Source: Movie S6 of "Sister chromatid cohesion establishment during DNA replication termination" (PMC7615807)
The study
The authors replicate single, surface-tethered DNA molecules in cell-free Xenopus laevis egg extracts and use fluorescence imaging to follow what happens to cohesin, the ring-shaped complex that holds sister DNAs together, when it was loaded before replication.

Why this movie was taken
It belongs to an assay of the two sister DNAs after replication. A linear DNA is held to the surface by 3'-biotins at its ends, and LacI bound to lacO repeats near both ends blocks replication forks. Replication starts from multiple origins. Excess label is washed out and extract with IPTG is added to release LacI, so forks can reach the DNA ends. Cohesin carries JF549 and newly made DNA carries AF647-dUTP; from the frames, cohesin is probably magenta and nascent DNA red (no key is given). One DNA lies horizontally in a single two-colour strip. Cohesin signal at the tether ends is not analysed. Frame interval, scale and any cohesin depletion of the extract are not stated.

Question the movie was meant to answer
Where are the labelled nascent DNA and the cohesin over time after LacI is released?

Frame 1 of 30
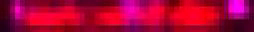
This is one linear DNA copied by replisomes from *Xenopus* egg extract, carrying cohesin rings loaded before the forks arrived. Forks from several origins copy the interior and merge where they converge, while LacI bound near both ends stops the outermost forks and keeps the ends unreplicated. The geometry of the tether makes this a test of cohesion: each parental strand has its 3'-biotin at the opposite end from the other's, so once IPTG releases LacI and forks run off, each sister should be anchored at only one end. Unlinked sisters could then retract toward opposite tethers, whereas cohesin encircling both could hold them together and keep DNA extended between the anchors.

At this point the DNA is still extended, with AF647-labelled nascent DNA lying in roughly three bright tracts along most of the span. That fits replication from multiple origins; the dimmer gaps may be unreplicated or just less labelled, since the excess label has been washed out. One diffuse JF549-cohesin signal sits in the interior, near the middle tract, so cohesin is present on or beside replicated DNA. This does not yet show that it links the sisters. The cohesin signals at the tethers are set aside. Neither end has visibly retracted.

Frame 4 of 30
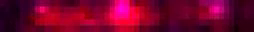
One arm of the replicated DNA has probably let go and recoiled toward the interior cohesin. The nascent DNA near the right tether stays bright through three frames, then is almost gone in the fourth, while nascent DNA brightens around the cohesin focus. Such an abrupt, one-sided loss argues against bleaching and fits a tensed strand released when a fork runs off the DNA end. In that same frame the interior cohesin shifts left by about a twentieth of the tether spacing, as expected if the pull from the right has weakened. If cohesin links the sisters, the freed arm should collapse only as far as that link, leaving the other sister stretched to its tether; the faint signal left on the right is about twice the level beyond the tether and could be that sister. A break in the DNA remains possible.

On the other side, the nascent tract is dimmer but still extended, and its outer edge has moved inward. The cohesin near the right end has moved inward by almost a tenth of the span. A surface anchor should not travel, so that cohesin is probably on DNA that has gone slack. Opposite shifts at the two ends are not simple drift. The interior cohesin varies in brightness, and its retention is clearer than its linkage of both sisters.

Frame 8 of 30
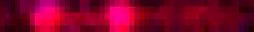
The replicated DNA now has one compact mass, at the interior cohesin, while the left arm is still spread out. Nascent DNA at the interior narrows and mostly loses its shoulder on the right. The left nascent tract still reaches from near its tether toward the interior. Its outer part becomes a bright spot only when JF549-cohesin appears there in the last two frames, so that spot is mainly cohesin rather than gathered DNA. It lies inside the original left-end cohesin by about a tenth of the tether spacing, so this arm has not retracted onto the left anchor.

This is the layout expected if one freed sister arm has coiled at a point where something holds it, leaving a single stretched sister to bridge to the right tether. Faint nascent signal still reaches toward that tether, above the level beyond it in every frame, which supports a remaining sister there. In another tethered molecule of this study, a similar interior mass was seen in only one frame before the DNA split to both tethers. Here it has lasted since frame 4, although the two frame intervals may differ.

Interior cohesin almost disappears at frame 5, then returns at the same mass. It is well placed to be the link, but these frames do not show it continuously.

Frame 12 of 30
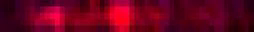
The interior mass of replicated DNA is the stable part of this molecule, while the left arm stays loose and shifts. Nascent DNA at the interior stays bright and compact at the same position in every frame, as expected for a coiled sister arm held at a fixed point with DNA extending to both anchors. The faint nascent signal toward the right is patchy but stays above the level beyond the tether, so a stretched sister there is likely, though its linkage is not shown. Sticking to the surface could also fix the mass in place.

Cohesin at this mass nearly disappears for two frames, returns, then weakens again. Return at the same site favours blinking or fluctuation of a few fluorophores over unloading, but these frames do not show cohesin present continuously.

The left nascent DNA stays spread between its outer edge and the interior. Cohesin marks its outer part at one position through frame 11; at frame 12 the brightest nascent DNA, with a faint cohesin signal, lies farther inward, almost a fifth of the tether spacing from the left anchor. The two shift together while the interior mass stays put, so this is probably a slack arm carrying its cohesin inward, not image drift or retraction to the left anchor. A different cohesin becoming visible could look the same.

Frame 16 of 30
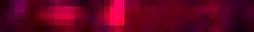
The replicated DNA still has a stable mass in the interior and a loose arm on the left whose shape keeps changing. The left nascent DNA stays at its new, more inward place, brightens, then spreads into a broad, weaker tract, so it still behaves like a slack arm rather than one retracted to its anchor.

JF549-cohesin becomes strong on this left DNA for two frames, then mostly fades. It lies at the inward site where faint cohesin had already appeared, so this may be the cohesin that earlier marked the arm's outer part, carried inward with the DNA. Movement in and out of the imaging layer, blinking or brief binding could all give the two-frame brightness. Separate faint cohesin is visible farther out, where the left-end cohesin lay at the start. It probably marks the tether, and it puts the loose arm well inside the anchor.

Interior nascent DNA stays compact, and its cohesin signal recovers, favouring retention over unloading. Faint nascent DNA toward the right weakens for two frames and then returns, so it remains compatible with a stretched sister, without proving linkage.

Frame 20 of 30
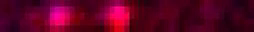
The loose left arm has probably become held at a second cohesin-bearing site. JF549-cohesin returns within the left nascent DNA, where it had been bright earlier. It brightens strongly for two frames, then weakens, but stays at nearly the same place. Nascent DNA thins on both sides of it, most clearly on its outer side by frame 20, as expected if a slack arm is drawn up to a cohesin that holds it. A compact nascent focus cannot be confirmed, because strong cohesin masks the nascent signal beneath it. Bleaching or release of DNA could also thin the flanks, and surface sticking could hold the site. Some faint nascent signal still lies outward, supporting a site inside the tether.

Recurrence at one place makes a retained cohesin more likely than the brief binding I considered.

Interior nascent DNA stays compact in place, and its cohesin flares, fades and partly recovers. Cohesin is seen at both sites together, so one complex moving between them cannot explain both signals. Whether either links the sisters remains unproven.

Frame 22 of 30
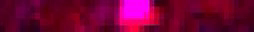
The left cohesin, probably with the last of the left DNA, has collapsed onto the interior mass in one fast step. JF549-cohesin on the left first flares at its usual site, when little nascent DNA can be seen on either side of it. One frame later that focus is gone, while the interior mass becomes broader, far brighter in cohesin, and shifted toward the right tether by about 6% of the tether spacing. The cohesin lost on the left roughly equals the gain in the interior, so the two sites' summed cohesin signal changes little. That favours transfer over blinking, bleaching or unloading, although flares make a two-frame balance imperfect evidence. How much nascent DNA moved is less certain, because strong cohesin masks it at both sites.

Such speed fits recoil after tension is lost on the left, through a sister breaking, an anchor or surface contact letting go, or a late fork run-off. The rightward shift fits a remaining pull from the right. Permanent surface sticking, at either mass, now looks less likely. Faint patchy nascent signal on the left is too near background in this frame to show whether a sister still spans it.

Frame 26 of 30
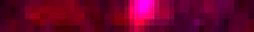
The replicated DNA now behaves as one cohesin-bearing mass, and the collapse of the left DNA has lasted: no compact nascent DNA or cohesin focus re-forms at the old left site. JF549-cohesin stays with the interior nascent DNA in every frame. It is dimmer than just after the collapse but still at least twice as bright as in the frame before it, which supports a lasting merger rather than a one-frame flare. Nascent DNA sometimes extends beyond the cohesin, first on the left and later as a weak shoulder on the right, as expected if loose coils or loops fluctuate around a held point.

The mass shifts slightly farther right, with small reversals, then stays in mid-span. Mobility argues against firm sticking. Had the left attachment been lost entirely, the mass would probably have retracted toward the right tether, so an anchor loss or complete break on the left now looks less likely. Broad nascent signal on the left rises clearly above the level beyond the tethers by frame 26, possibly a stretched sister bridging to that side. The matching signal on the right has mostly sunk to background, so a right-hand bridge is no longer supported by eye; bleaching could hide it. Cohesin linking both sisters fits this layout but is not proven.

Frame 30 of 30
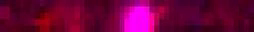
The replicated DNA ends the movie as a single cohesin-bearing mass in mid-span, with no second focus re-forming on either side. JF549-cohesin is bright, weakens once, then is bright and broad in the last two frames. Nascent DNA within the mass is clearest in the frame where cohesin weakens; in the brightest frames cohesin masks most of it. Recovery at the same mass again favours retention with fluctuating brightness, and fresh loading is not needed to explain it.

The mass drifts slightly back to the left, undoing some of its earlier rightward shift, and wobbles across the DNA axis. A mass pulled only from the right should not return, so DNA probably still holds it from both sides, although image jitter could contribute.

The nascent signal on the left fades and returns in patches, but it stays above the level beyond the tethers in every frame and is strongest along the DNA axis, so it is probably DNA bridging to that side. The right side is only intermittently above background. The outcome fits sisters held together at cohesin, with freed arms coiled there. In another tethered molecule of this study the interior mass gave way to one focus at each tether, with nothing left in mid-span; that separation does not happen here. The frames show lasting colocalisation; they do not show that cohesin encircles both sisters.

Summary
Replisomes from *Xenopus* egg extract copy one tethered DNA from several origins. Once IPTG releases LacI, forks can run off the ends, leaving each sister anchored at only one end. Unlinked sisters could then retract to opposite tethers, whereas linked sisters should coil their freed arms at the link. Times are frame numbers, since the interval is not given.

At frame 1 nascent DNA spans most of the molecule, with JF549-cohesin in the interior. At frame 4 the right nascent tract abruptly vanishes while DNA brightens at the interior cohesin, probably an arm recoiling. The left arm stays spread and slack, and at frame 12 its brightest part and a cohesin signal shift inward together. By frame 20 cohesin is steady at that left site while nascent DNA around it thins. Between frames 21 and 22 the left focus disappears and the interior mass broadens, brightens in cohesin and shifts right. From frame 22 to 30 one cohesin-bearing mass remains in mid-span. In another molecule of this study (Movie S5, cohesin not shown), a similar interior mass was seen in one frame before the DNA separated to both tethers. The lasting mass here fits sisters held together at cohesin, without proving it.

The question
The movie answers the location question clearly for the bright signals, but only partly for the whole DNA. Nascent DNA starts spread along the molecule (frame 1), becomes an interior mass plus a loose left arm (frames 4 to 20), then ends as one interior mass (frames 22 to 30). Interior cohesin colocalises with nascent DNA, apart from near-disappearances at frame 5 and frames 9 to 10 and other weak frames. A second cohesin marks the left arm intermittently, settling at one site from about frame 12 and strong there in frames 18 to 21. Original tether signals are excluded. Strong cohesin masks nascent DNA beneath it, so how compact the left DNA became is uncertain. Faint nascent signal toward the right tether is above background in frames 4 to 21 and then largely lost, while faint signal on the left persists to the end. Both could be stretched sisters, but neither shows which sister it is. Colocalisation does not show that cohesin encircles both sisters.

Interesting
First, the two arms collapse differently, the right in one step at frame 4, the left gradually, with a last fast step at frame 22. Forks may reach the two ends at different times, or a left contact may have held until it broke. Confidence in the asymmetry is high, in its cause low. Labelling CMG helicase would show whether fork run-off precedes each collapse.

Second, the left cohesin apparently joins the interior mass in one frame step. The interior gains about as much cohesin signal as the left loses, and on average stays several-fold brighter than in frames 12 to 20. Two cohesins might hold separate sites until tension changes, then be swept together with the DNA. I am fairly confident they merged, though flares add uncertainty. Two-colour cohesin and faster imaging would test this.

Third, interior cohesin fades and returns at the same mass. Blinking or movement within a flexible coil seems likelier than unloading and reloading, with moderate confidence. A second dye on cohesin would separate blinking from loss, and adding differently labelled cohesin with the IPTG extract would reveal exchange. Compaction need not be passive coiling alone: egg extract quickly compacts DNA tethered at one end, and interphase extract makes cohesin-dependent loops on histone-depleted DNA [PMC8056035]. Cohesin could therefore help gather this DNA without linking sisters.

